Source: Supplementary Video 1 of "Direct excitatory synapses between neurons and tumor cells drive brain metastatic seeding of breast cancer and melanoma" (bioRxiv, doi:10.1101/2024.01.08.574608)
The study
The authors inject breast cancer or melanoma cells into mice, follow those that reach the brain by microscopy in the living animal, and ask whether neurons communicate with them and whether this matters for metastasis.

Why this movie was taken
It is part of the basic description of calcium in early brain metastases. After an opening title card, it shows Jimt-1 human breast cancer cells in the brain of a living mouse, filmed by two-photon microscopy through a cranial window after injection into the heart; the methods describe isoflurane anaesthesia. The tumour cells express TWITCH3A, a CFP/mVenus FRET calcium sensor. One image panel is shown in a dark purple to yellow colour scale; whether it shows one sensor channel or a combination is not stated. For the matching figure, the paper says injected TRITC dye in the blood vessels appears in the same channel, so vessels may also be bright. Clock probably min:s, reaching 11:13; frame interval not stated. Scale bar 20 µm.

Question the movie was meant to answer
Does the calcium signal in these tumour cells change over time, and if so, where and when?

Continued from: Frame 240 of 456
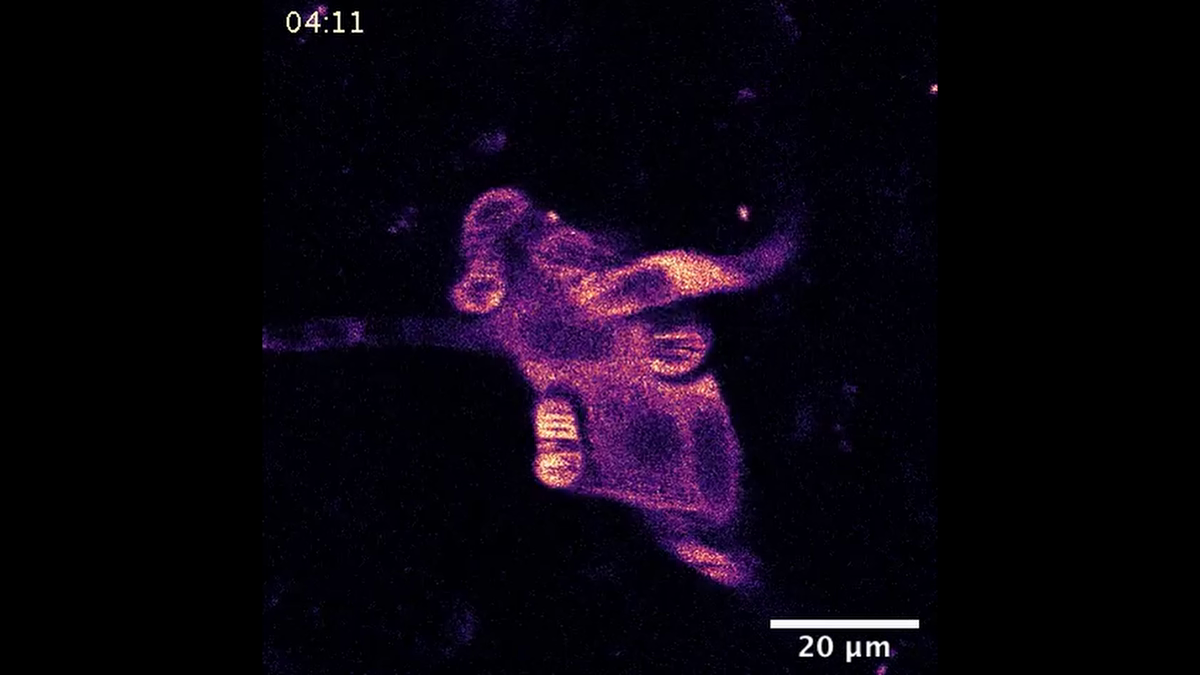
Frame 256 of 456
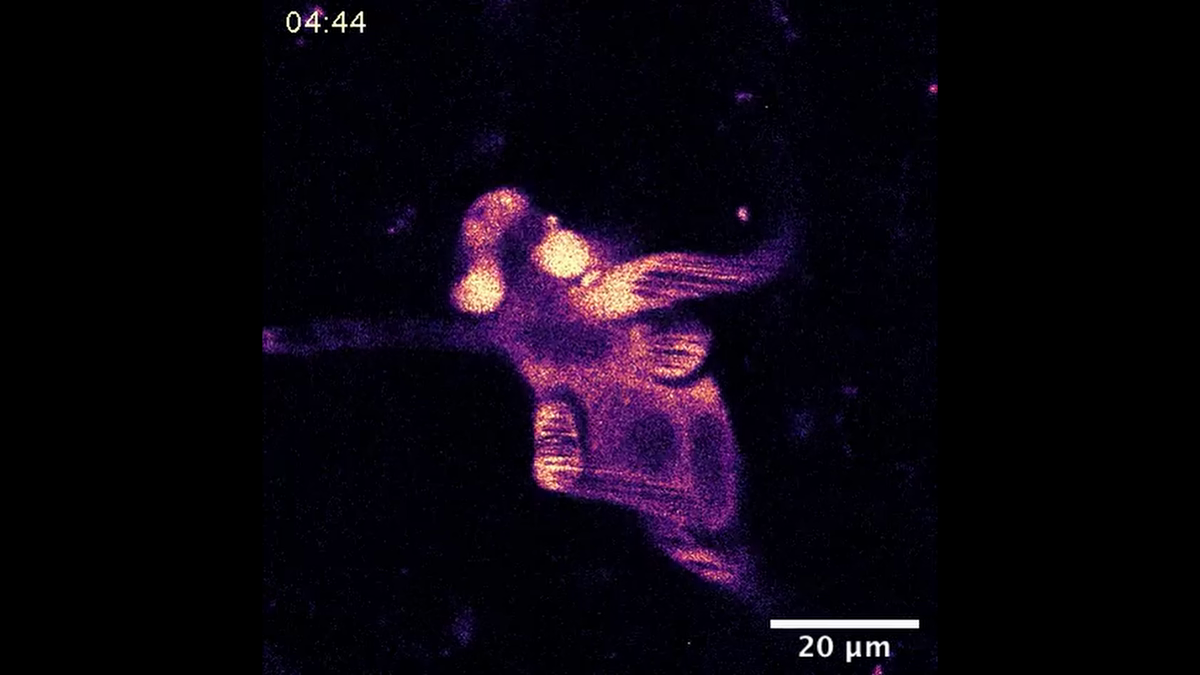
The three tumour cells keep calcium near baseline: cytoplasm around their nuclei shows no clear rise, so pumping still balances release and entry more than two and a half minutes after the flank cell recovered.

The blood beside them accounts for the large changes. The sleeve along the upper arm is gone by 04:14, returns for a moment at 04:20 and is gone again by 04:21, so it fails the persistence test; I now favour passing plasma over calcium in a fourth tumour cell. The dark oval stays unfilled at the same place both times, so something fixed may lie there. At 04:19 the arm's base, the small round profile and the loop's lower lobe are bright. The round profile is half-empty at 04:21 and a ring again by 04:37, then all three refill by 04:44 with the upper loop. They are therefore probably connected parts of one winding capillary, receiving plasma with few red cells in bursts. The lower and flank lobes stay striped, suggesting steadier red-cell traffic, perhaps in another branch. Flow direction cannot be read at this sampling.

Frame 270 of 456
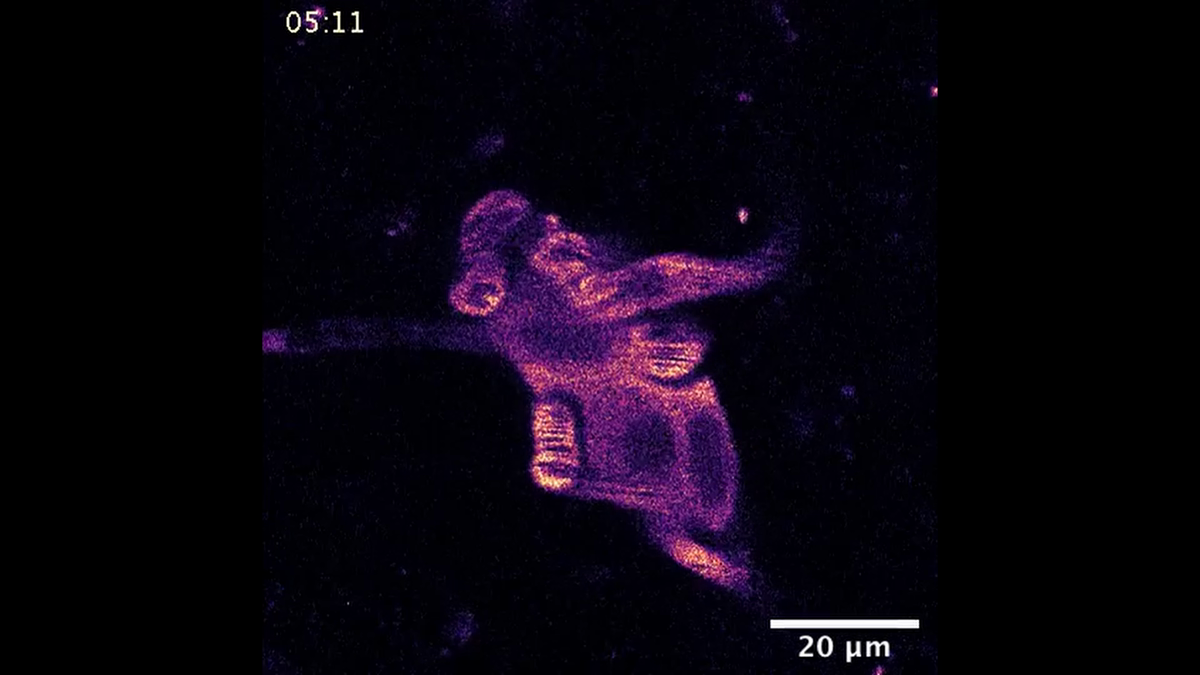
The three tumour cells hold their calcium at rest while the blood beside them returns to cell-rich flow. Cytoplasm around their nuclei shows no lasting rise through 05:11, roughly three minutes after the flank cell recovered, even as the adjacent vessels flash. Plasma passing nearby is therefore not visibly setting off calcium entry or release.

The burst that filled the winding capillary is gone by 04:49, leaving rings and streaks in the round profile; the upper loop alone refills for a moment at 04:50. Red cells travelling in the vessel core, with a thin layer of dyed plasma against the wall, would give the bright rims and dark centres. The upper arm then brightens by itself at 04:53 and is dim again by 04:57, which fits another brief plasma gap but weakens my idea that the arm and loop form one simple channel; a branch is possible. A dark oval recurs in the arm at 05:11, so a fixed nucleus is not excluded. The lower and flank lobes stay striped, consistent with continuing red-cell traffic.

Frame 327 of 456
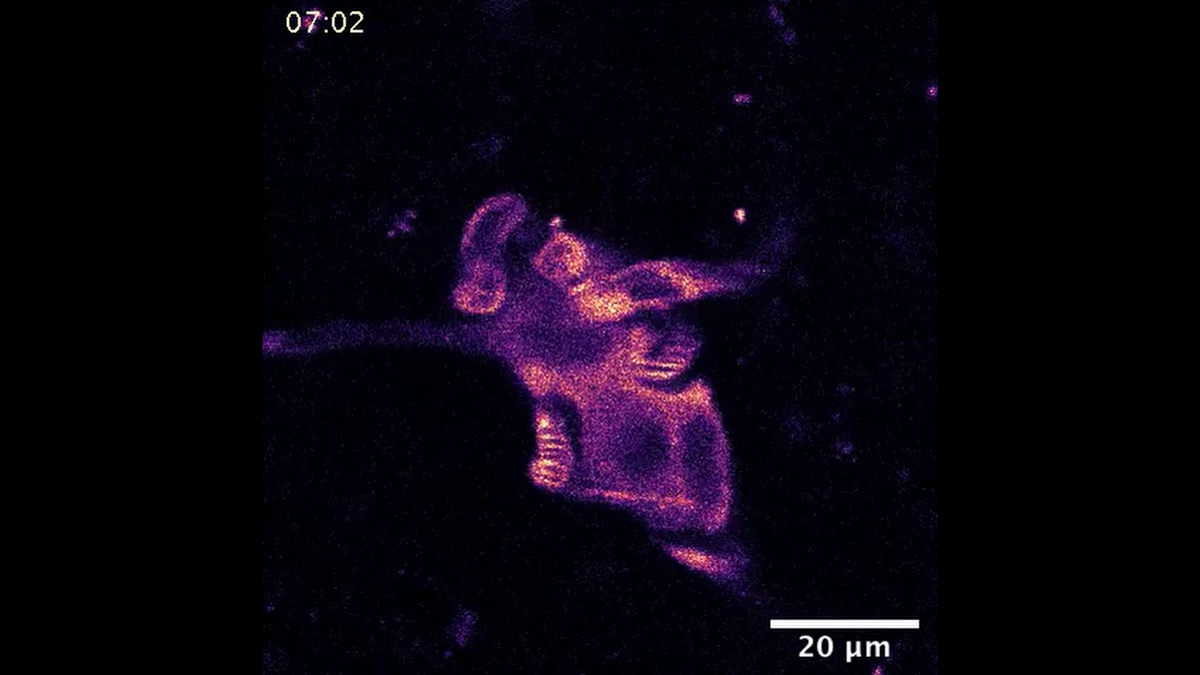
The flank tumour cell raises its cytosolic calcium a second time, so my earlier conclusion that its response was a single event was premature. It is near rest at 05:58 and doubles its signal by 06:01; it stays high past 06:25, passes half-height at 06:31 and is close to baseline by 06:41. The nuclear region rises and falls by the same proportion, as expected if calcium passes through nuclear pores.

The peak matches the first event in this cell, but lasts about 30 seconds at half height against about 80. A similar release with less sustained entry would explain that. The round-nucleus neighbour and the upper cell stay at rest and the outer arch rises only about 10–15%, so one cell's rise does not reliably recruit the next, and the arch probably belongs mostly to another cell. Two events about five and a half minutes apart show recurrence, not rhythm, and identify no trigger.

The capillaries appear to narrow meanwhile: the upper part of the striped lobe shrinks from roughly 4.6 to 2.6 µm between about 05:11 and 06:25, and the flank lobe also thins, leaving a wider dark gap beside the tumour. Constriction could do this, but so could a slow axial drift, even though tumour nuclei keep their size. The dark oval in the upper arm keeps returning in place, which strengthens the case for a fixed nucleus there.

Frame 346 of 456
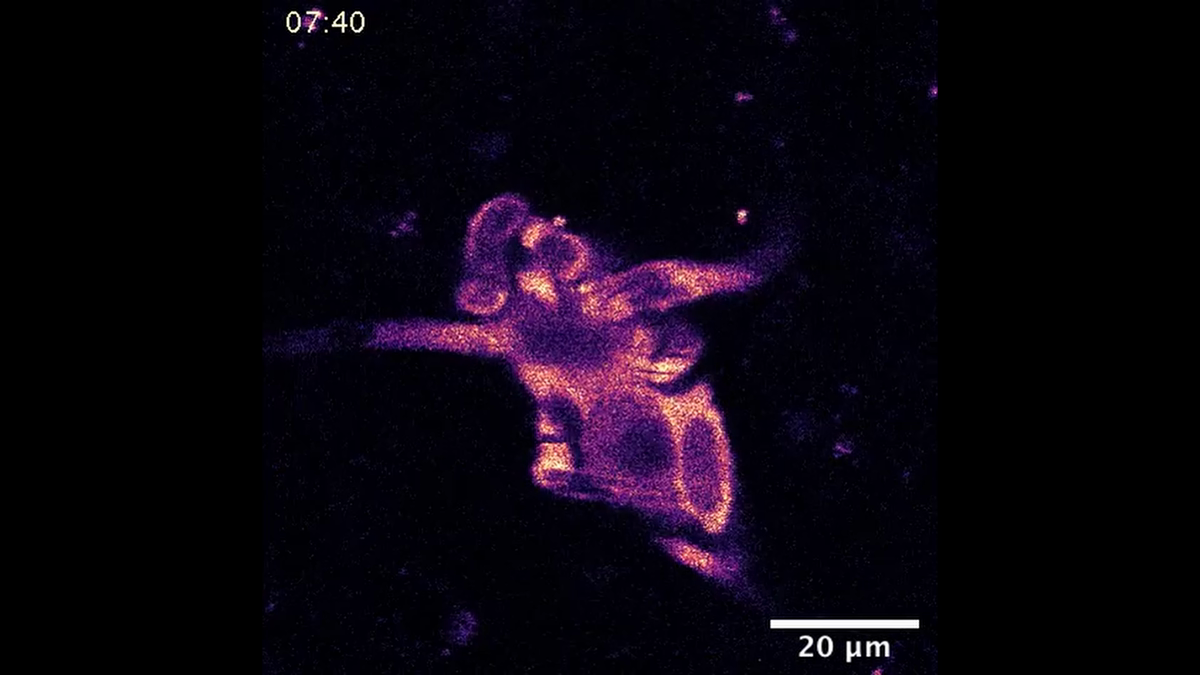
The flank tumour cell raises its cytosolic calcium a third time. It rests from about 06:41, creeps up slowly from 07:23, and jumps by 07:31 to nearly twice its resting signal, where it stays at 07:40; the nucleus brightens in proportion. This onset comes a minute and a half after the second, against about five and a half minutes before that, so the spacing is irregular. The slow foot before the jump would suit calcium building toward a threshold for regenerative store release, though repeated outside input could also act; neither is tested here. The round-nucleus and upper cells stay at rest and the outer arch rises only slightly, so the activity now looks cell-specific.

At 07:40 about 17–20 µm of the long thin arm next to the colony also brightens, ending abruptly at a dark gap. This arm had kept an almost unchanging pattern for minutes, as a stalled capillary would, so a front of dyed plasma entering it is the likeliest reading, though a calcium rise in a tumour process remains possible from one time point. Two patches appear simultaneously between the upper loop and the round profile, perhaps plasma in a connecting vessel.

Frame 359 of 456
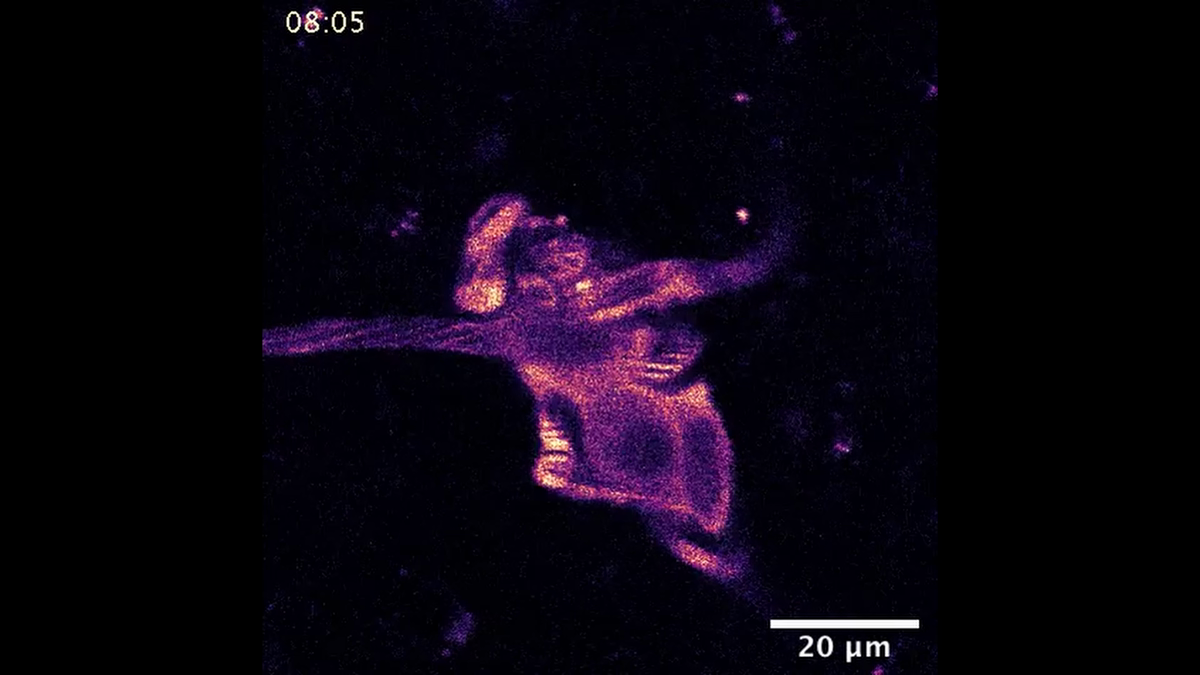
The long thin arm beside the tumour cells is probably a stalled capillary that now reopens. Its faint pattern had hardly moved since the start; after plasma entered at 07:40, it fills to the edge of view by 07:41–07:43 and joins, through a smooth curve over the upper tumour cell, the bright patch below the round profile. Separate gaps follow at 07:44, then fine oblique streaks that change with every frame, and its average signal stays more than twice as high as before. Flowing red cells and plasma replacing packed, stationary cells would do this, and the outward-moving front suggests blood entering from the colony side. Such stalls occur spontaneously in mouse cortical capillaries (PMC10495839), so the tumour need not have caused this one. A focus shift would not produce an advancing front.

The flank cell meanwhile clears its third calcium rise: it is bright at 07:47, passes half-height at about 08:00 and is much dimmer by 08:05, without the long plateau of the first event. Its rise began some ten seconds before the vessel reopened, so returning flow did not start it. The upper loop fills at 07:44, as the long capillary empties of plasma, and its lower lobe again at 08:05, while tumour calcium is high and then falling, so the two signals are not changing together.

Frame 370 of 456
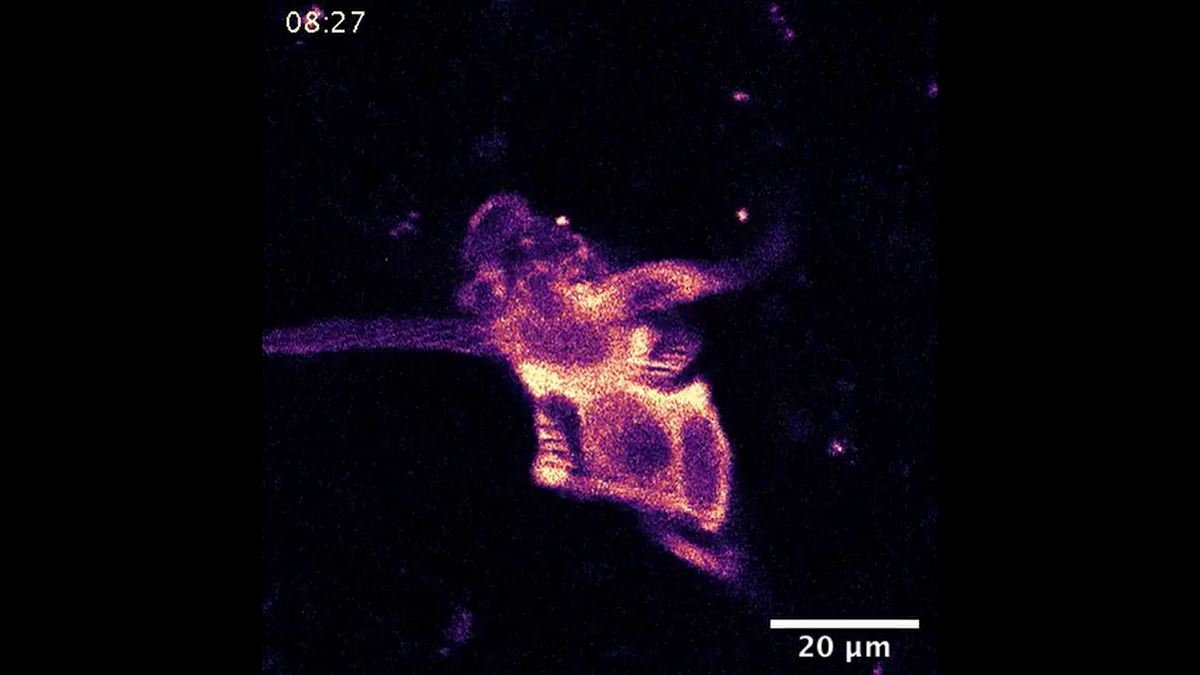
The tumour cells again raise their cytosolic calcium together, as in the first response, but this time the upper cell leads. All stay at rest until 08:21. By 08:22 the upper cell brightens sharply around its horizontal nucleus, where signal rises by about two thirds, along with the adjoining band and, over 08:22–08:23, the outer arch, while the flank and round-nucleus cells have not changed. By 08:27 these two and the inner arch are bright too, and the upper cell's nuclear signal has doubled, against a rise of only about a third in the first event. My view that the activity is cell-specific was too narrow. The outer arch here rises with the upper cell and before the flank cell, which supports its being the upper cell's process or a separate cell.

A few seconds' spread fits IP3 or calcium passing through gap junctions, or released ATP, but a shared stimulus met with different delays would look similar. Nuclei hold their places and remain darker than the cytoplasm, while the upper loop and long capillary dim, which argues against a focus shift or an imaging-wide gain.

Signal also brightens beside the dark oval in the upper arm. This may be the upper cell's extension or a fourth tumour cell, though plasma could contribute.

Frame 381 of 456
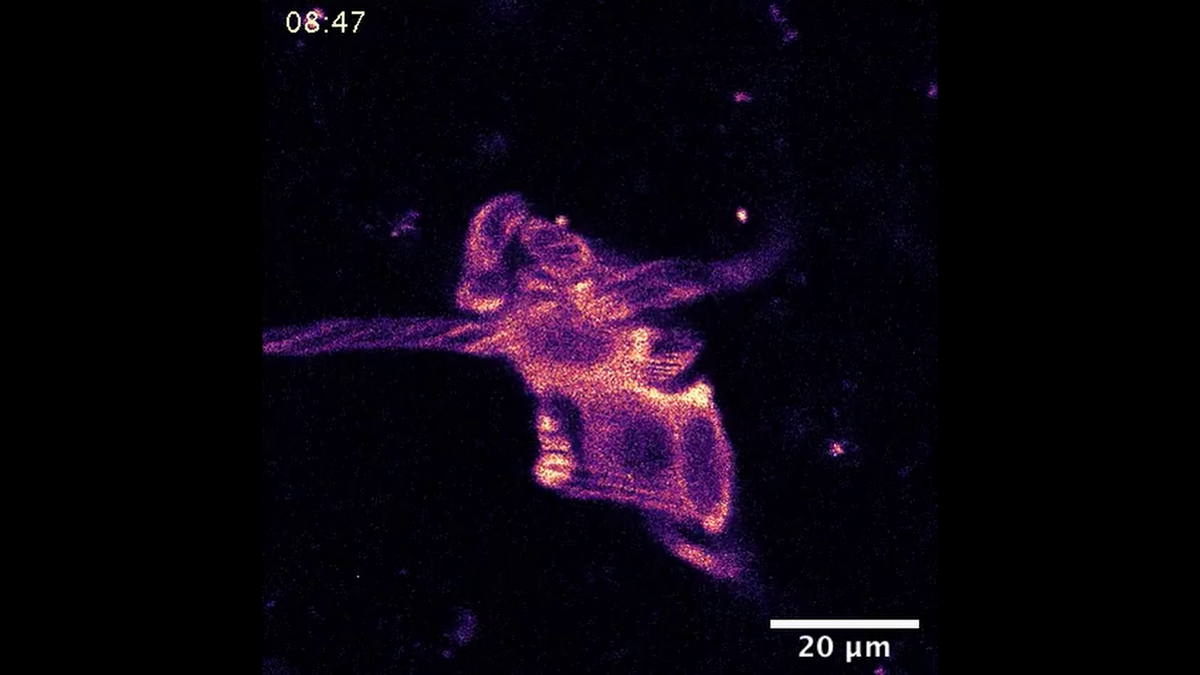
The tumour cells hold their shared calcium rise for about ten seconds and then begin clearing it, again at different rates. The inner arch drops first, by 08:42, and the round-nucleus and flank cells pass half-height at about 08:43–08:44, only some 16 seconds after they rose. The upper cell and the outer arch, which rose first, are slowest: at 08:47 the arch is still near its peak and the upper cell's nuclear region keeps about two thirds of its rise. The outer arch thus follows the upper cell in both rise and fall, so I was probably wrong to give it to the flank cell; the inner arch falls with the round-nucleus cell instead.

Pumps overtaking a brief release would explain the quick recoveries, and slower clearance or lingering entry the upper cell's lag. A nearly shared onset with separate recoveries fits a common trigger or limited coupling, followed by each cell's own calcium handling.

Blood behaves differently: the upper loop fills at 08:30 and 08:40, emptying between. The upper arm's sleeve loses its brightness by 08:30 and later carries streaks, so plasma now seems likelier there than a fourth cell's calcium.

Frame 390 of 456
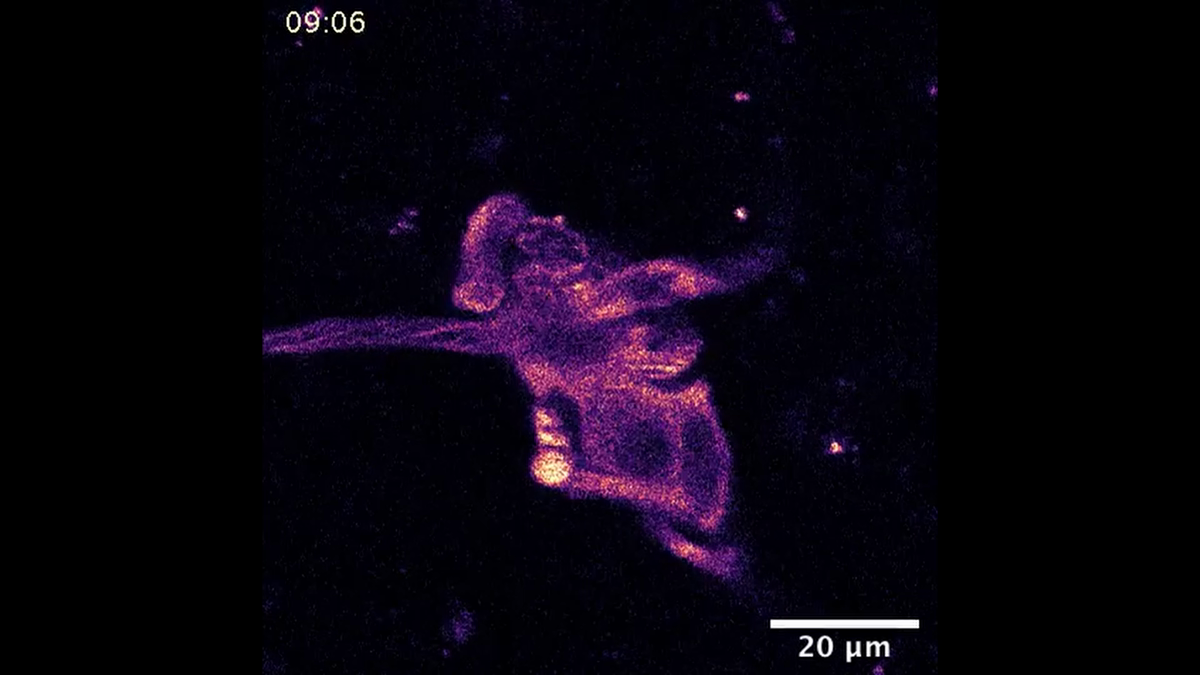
The tumour cells finish most of their clearance from the shared calcium rise. The upper cell and the outer arch, the last to stay high, pass half-height at about 08:51 and are near rest by 09:00; the flank cell's remaining signal is gone by about 08:58. The colony-wide response thus lasted roughly 40 seconds, and its staggered decay fits pumping by each cell.

Blood in the long capillary probably slows briefly. Oblique streaks through 08:55 give way at 09:00 and 09:02 to separate dark gaps, as slow red cells would look during scanning, then fine streaks return. Patches between the upper loop and round profile appear at the same time, supporting a connected vessel. Some earlier "plasma gaps" may therefore have been slowed flow.

In the upper arm, the bright sleeve at 08:51 is replaced by streaks at 08:52, too fast for this sensor, so the sleeve is plasma. The dark oval it surrounds has nevertheless kept one place through most of the recording, which a passing or lingering blood cell would not do. A fixed nucleus of endothelium, pericyte or a tumour cell hugging the wall fits better.

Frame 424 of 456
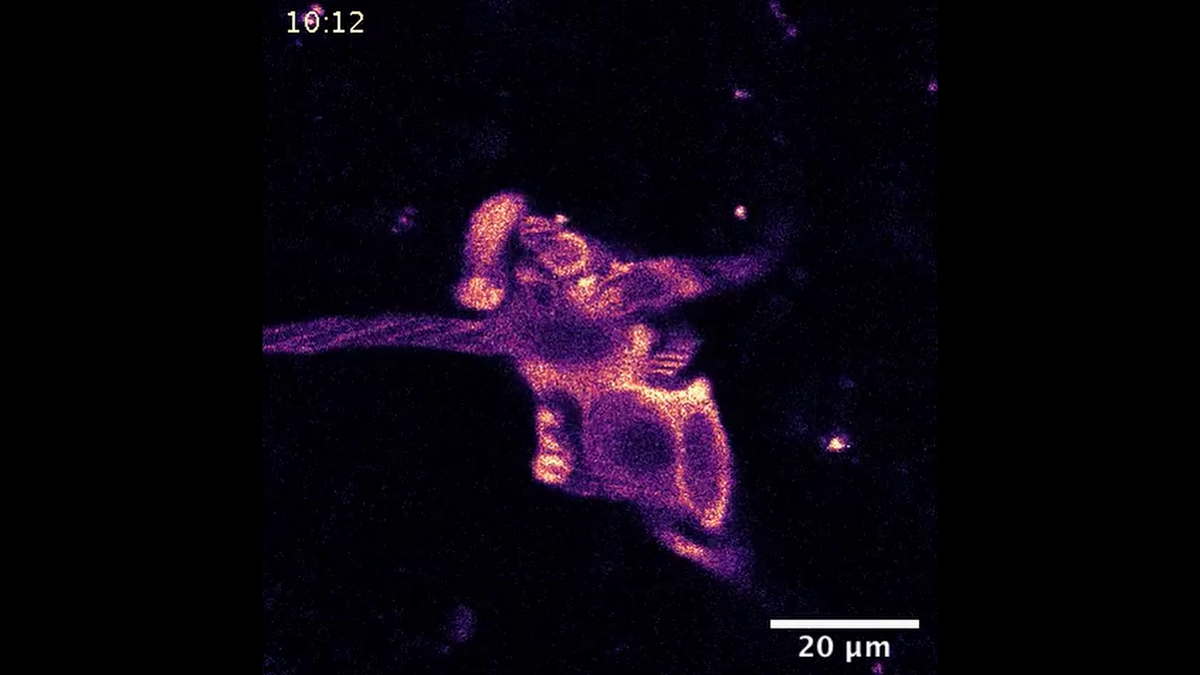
The tumour cells now respond one by one. The flank cell jumps from rest at 09:07 to nearly double by 09:09 and holds for about 47 seconds, passing half-height at 09:56 and resting by 10:02. During that plateau the round-nucleus cell raises its own calcium for the first time without the upper cell: it climbs from about 09:38, is roughly 50% above rest by 09:46 with its nucleus following, and recovers by about 10:00. The inner arch brightens a few seconds before it, so calcium or a messenger may pass that way, though cause cannot be read from order alone.

At 10:09 the outer arch brightens abruptly, then a band on the adjoining side of the upper cell and, by 10:12, the flank cell again. The upper cell's nuclear region and the round-nucleus cell stay dim, so the arch can act apart from the upper cell's body, as a separate cell or a process with local calcium would.

The flank cell's last four onsets, counting the shared event, are roughly 40–60 seconds apart, so its activity begins to look like a slow oscillation. Cycles of IP3-driven store release and pump refilling could set such a pace, as in other non-excitable cells, though repeated outside input could too. The upper loop fills at 09:46 and 10:12, while the long capillary stays dim and streaked, which argues against an imaging-wide gain.

